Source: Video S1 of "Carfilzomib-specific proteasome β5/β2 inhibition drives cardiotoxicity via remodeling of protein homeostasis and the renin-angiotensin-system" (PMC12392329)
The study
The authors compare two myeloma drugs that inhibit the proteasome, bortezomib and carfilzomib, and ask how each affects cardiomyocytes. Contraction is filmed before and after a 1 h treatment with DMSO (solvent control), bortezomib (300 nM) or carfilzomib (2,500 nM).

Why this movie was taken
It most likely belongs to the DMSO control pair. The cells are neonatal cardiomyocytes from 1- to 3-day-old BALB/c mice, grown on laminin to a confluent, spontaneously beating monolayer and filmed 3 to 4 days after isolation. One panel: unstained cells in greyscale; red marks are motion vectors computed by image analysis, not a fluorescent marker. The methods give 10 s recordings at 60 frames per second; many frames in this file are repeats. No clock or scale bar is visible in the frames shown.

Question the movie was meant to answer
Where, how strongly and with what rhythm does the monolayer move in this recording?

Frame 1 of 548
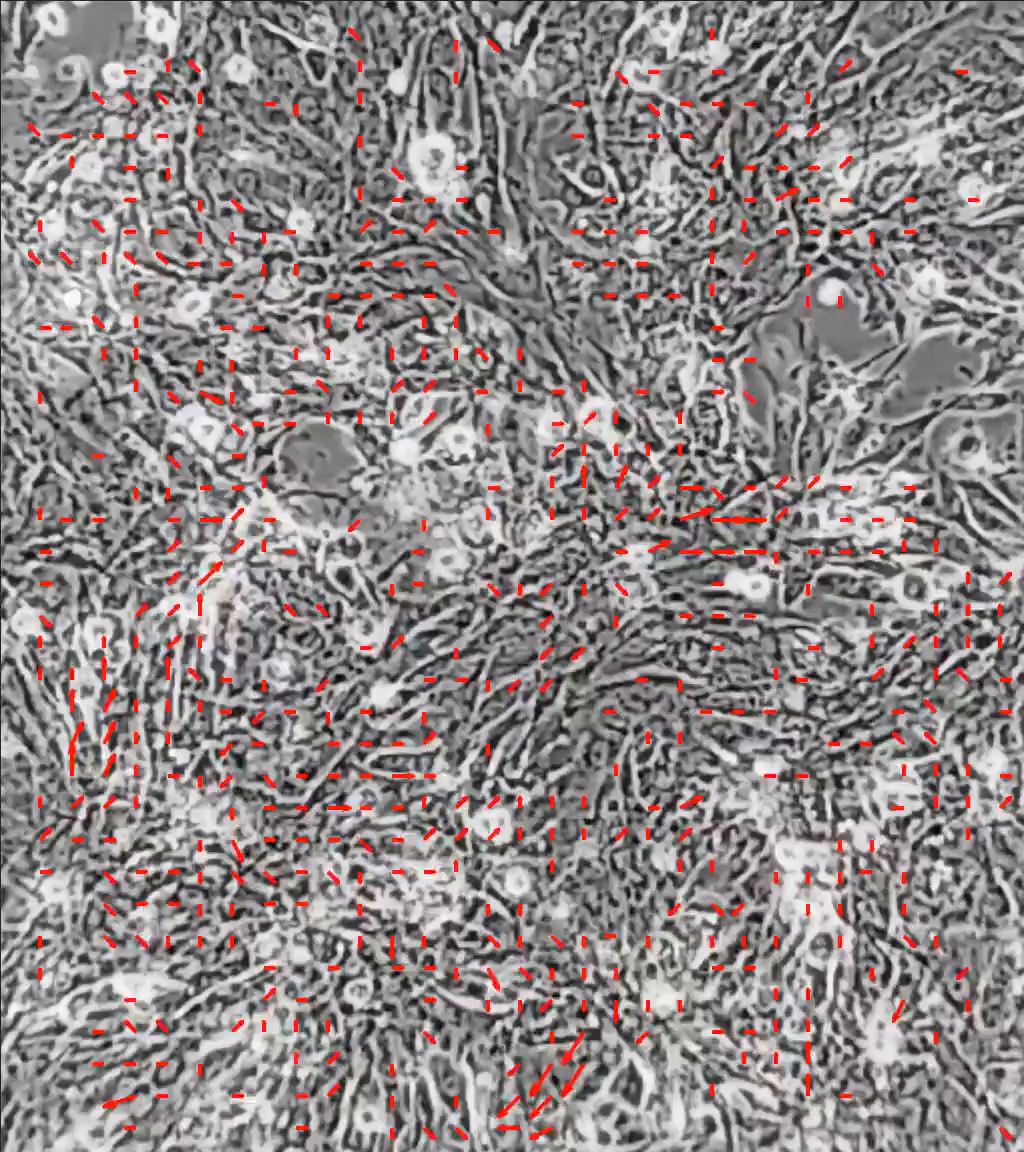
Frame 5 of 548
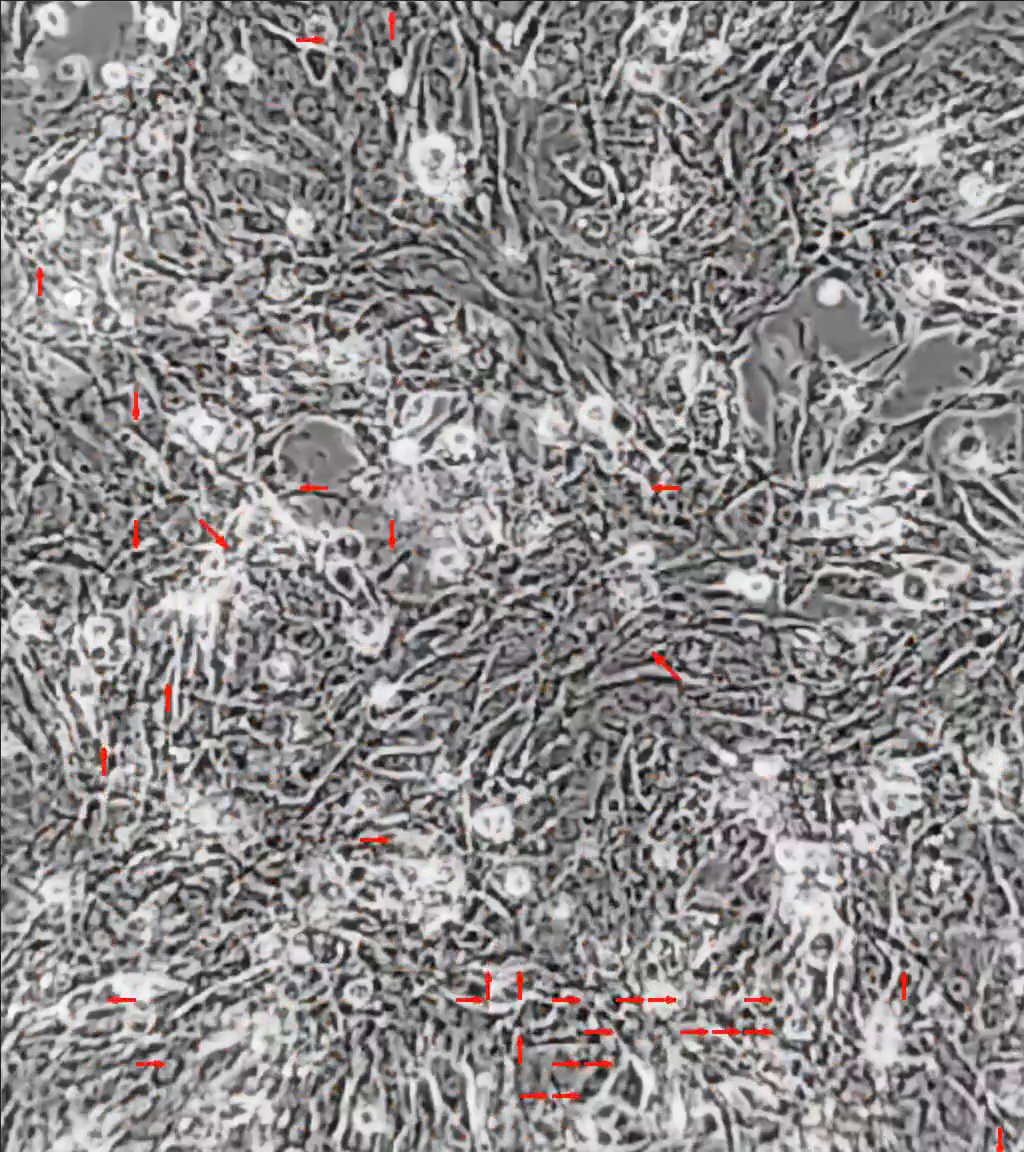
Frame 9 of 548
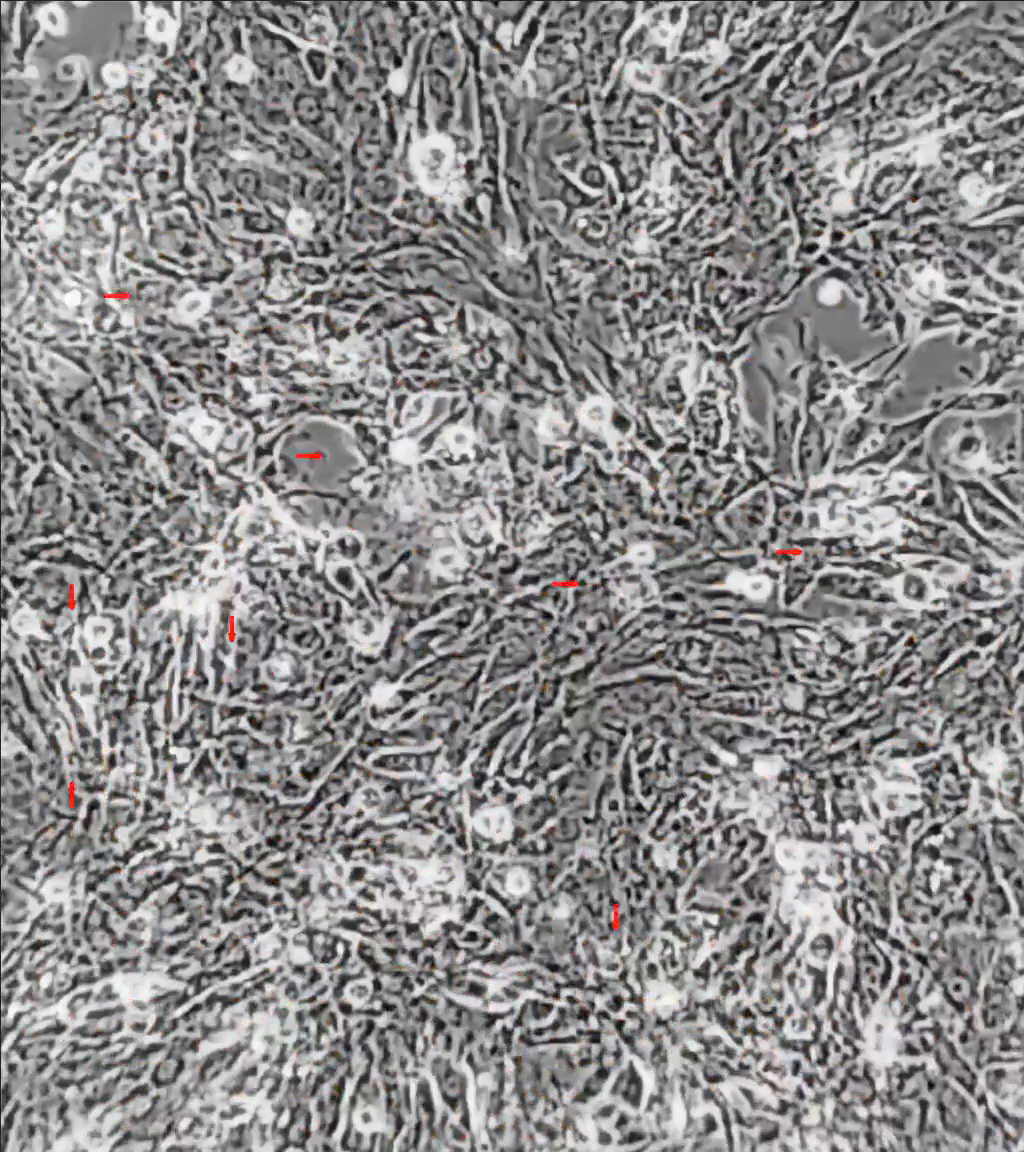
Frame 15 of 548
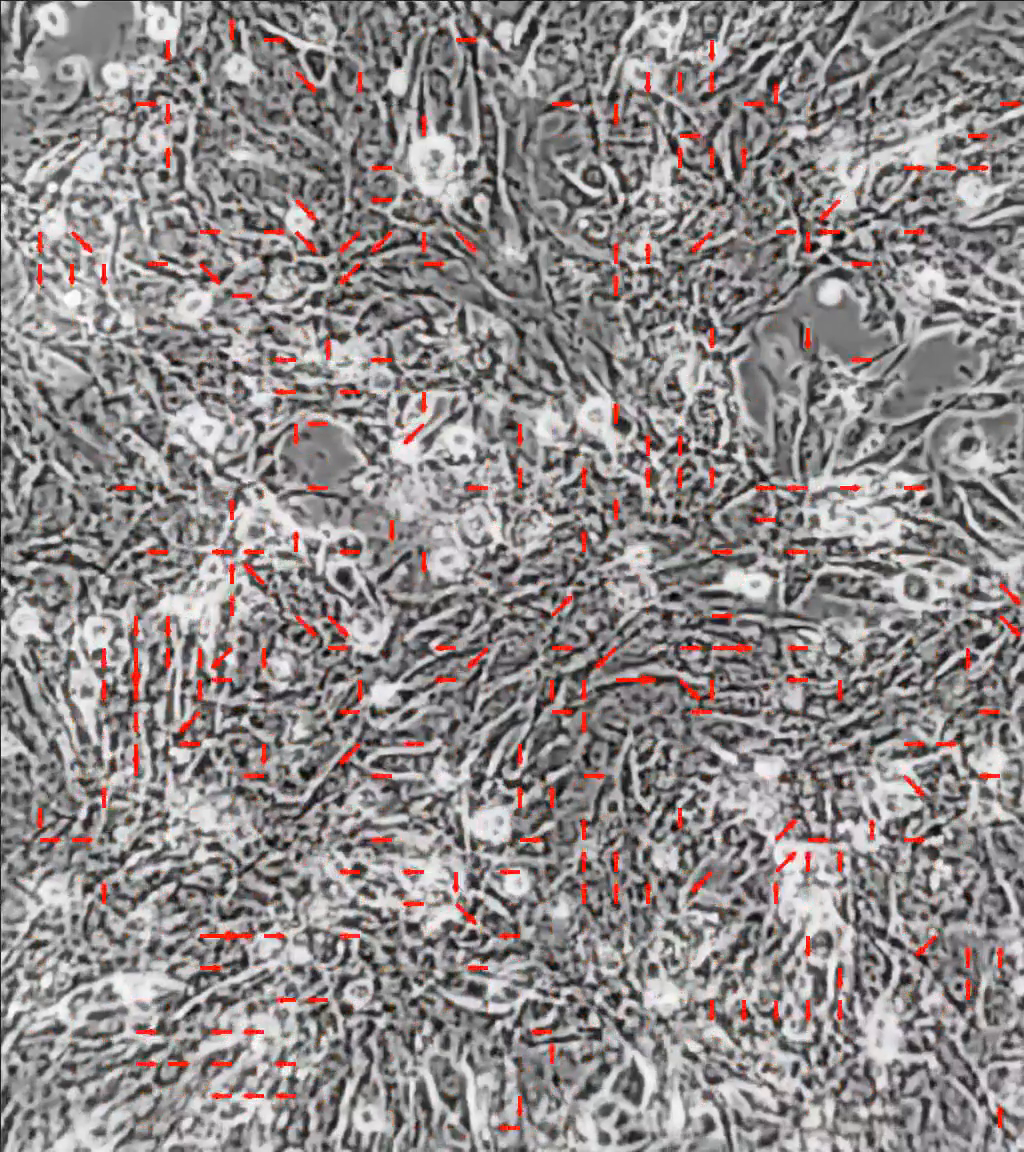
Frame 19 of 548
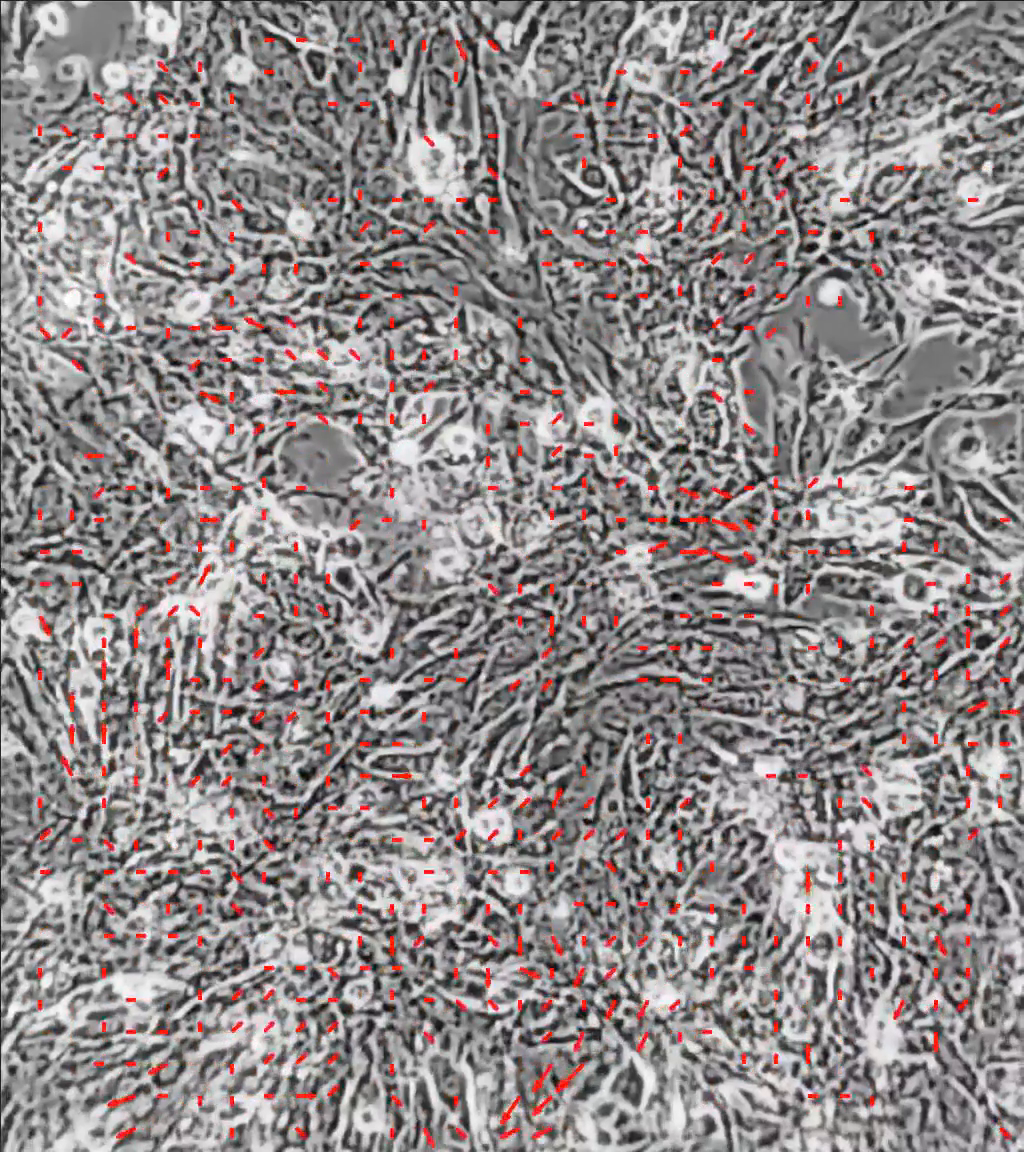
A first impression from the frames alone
The last patch to relax swings past its rest position in every beat examined. Seen: near the end of relaxation (frames 5, 79, 172, 266, 359) almost the whole sheet is still, yet this patch keeps moving, now sideways or across its earlier oblique direction. The notes measured a passage of about one pixel beyond rest, followed by a return. Known: elastic recoil in a heavily damped, adherent cell layer should creep back to rest and not overshoot. Inference: either neighbours that still hold tension pull the patch through rest, or the patch has a second, late active contraction (delayed excitation, or a late calcium release). The second option would be a local after-contraction locked to each beat, which the background does not mention.

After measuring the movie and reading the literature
A patch swings past rest each beat
In a beating sheet of mouse heart cells, one small patch swings past its resting position at the end of all 28 beats measured, as its left part becomes shorter than at rest and its right part longer; this is not a springy bounce, but whether the left part simply relaxes late or is activated a second time could not be tested.

What cannot be decided here comes first: the movie has no calcium, voltage or force signal, so why the patch moves late is inferred.

What is seen is firm. The sheet beats every 18.6 frames. Near the lower edge a patch around a small smooth area moves up to 3 px one way, passes back through its resting place, swings 1.4 to 2.4 px to the left at its strongest points, and returns over about four frames, in 28 of 28 beats at five points; one point reaches only 0.5 px. Arrows pasted on still frames give at most 0.14 px on average, and the authors' own arrows reverse in the same order. The frames chosen by the first reader show the return stroke, not the overshoot. The patch is the largest late-moving region (1.27 px from rest when the sheet median is 0.16), but 9% of the moving field overshoots by more than 0.5 px, as do parts of four of the five other movies, marginally in one.

Local strain narrows the cause. During the common contraction the left part is stretched by 2% while tissue to the right shortens. At the overshoot the left part is 3.9% shorter than at rest and the right part 2.2% longer, each in 28 of 28 beats; arrows alone give about 0.4%. So the patch is not one passive piece: its left part shortens, its right part is stretched. The left core is also slightly short on time at onset in 25 of 28 beats, which favours a single contraction that outlasts its neighbours, but only 17 of 28 clearly exceed the arrow null.

Some measurements go the other way. The left part falls below rest length before the tissue at x640-720 has relaxed (later in only 3 of 28 beats), and the late shortening has a new axis. A second activation therefore keeps about 22%. The same shortening-and-stretch pair appears at only 5 of 12 overshoot points in this movie, so it is not a rule for the sheet, and it was not tested in the other movies.

The premise that a damped layer cannot pass its rest point holds for passive recoil only; active units with different timing move their shared border past rest without inertia (inference).

The source paper gives field-level velocities and their quotient. The nearest work, PMC9299844, shows multiphasic local motion in human cell sheets on rigid plastic, modelled as cells stretching one another. New here is the end-relaxation crossing of rest with paired strains, in one murine patch: a modest new case of a known kind.

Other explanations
1. Second or delayed active contraction of the left part (late excitation or late calcium release). About 22%, raised after a check. For: true shortening below rest length in 28/28 beats, starting before the x640-720 tissue is fully relaxed (25/28), along a new axis, fastest at k=12-13. Against: slight on-time shortening at onset (25/28, weak against the null); the fall is gradual from about k=9, with no abrupt separate onset; its zero-crossing time varies with that of the right tissue from beat to beat (r=0.57), though mechanical coupling alone could give this. Calcium or voltage imaging is the needed test; it cannot be run here.
2. Whole patch passively tugged by outside neighbours. About 5% as sole cause. Fits the stretched right part (28/28); does not fit the shortened left part (28/28), unless it is squeezed from outside, which was not tested.
3. Elastic or inertial overshoot. About 1%: the shortening/stretch pair is not a recoil pattern, and inertia is negligible at this scale (inference).
4. Arrow, compression, drift or tracking artefact. About 2%: null displacement at most 0.14 px on average against 1.4-2.4 px; still movie zero; authors' vectors reverse too.

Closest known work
Nearest: PMC9299844 (opened). hiPSC-cardiomyocyte monolayers on rigid plastic or glass show multiphasic local motion despite uniform action potentials; in their model strong cells shorten while neighbours are stretched, then roles reverse. Same: confluent sheet, local multiphasic motion, explained by cell heterogeneity. Differs: human cells, scalar motion profiles, interactions placed in the high-calcium phase. What is left as new: murine neonatal sheet, a patch crossing its rest position at end-relaxation in 28/28 beats, with paired shortening below rest and stretch; I did not find these in the passages read.
PMC13574337 (opened): tug-of-war between sarcomeres in hiPSC-CMs, some elongating beyond rest at the end of contraction; smaller scale and largely stochastic on soft gels, more static on stiff ones, while this patch repeats every beat.
PMC7511828 (opened): motion vectors in hiPSC-CM sheets; relaxation starts at the centre, which may be passively stretched; no overshoot in the passages read.
PMC3106846 (abstract start only): post-systolic shortening in ischaemic rat heart, an organ-scale analogue.
PMC10716988 (abstract start only): early shortening then rebound stretch in dyssynchrony.

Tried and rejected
Drift (removed, about 0.15 px per beat); arrow contamination (masking, paste test for displacement, a check, and for strain); repeated frames (no exact repeats in the decoded file); uniqueness of the patch (rejected); whole-patch passive tug (does not fit the left part); inertial recoil. Came out against my reading: left part crosses rest length later than the x640-720 tissue in only 3/28 beats; the shortening/stretch pair at only 5 of 12 overshoot points. Two scripts failed or returned nothing and were redone. Searches 31, 32, 34 gave no closer paper.

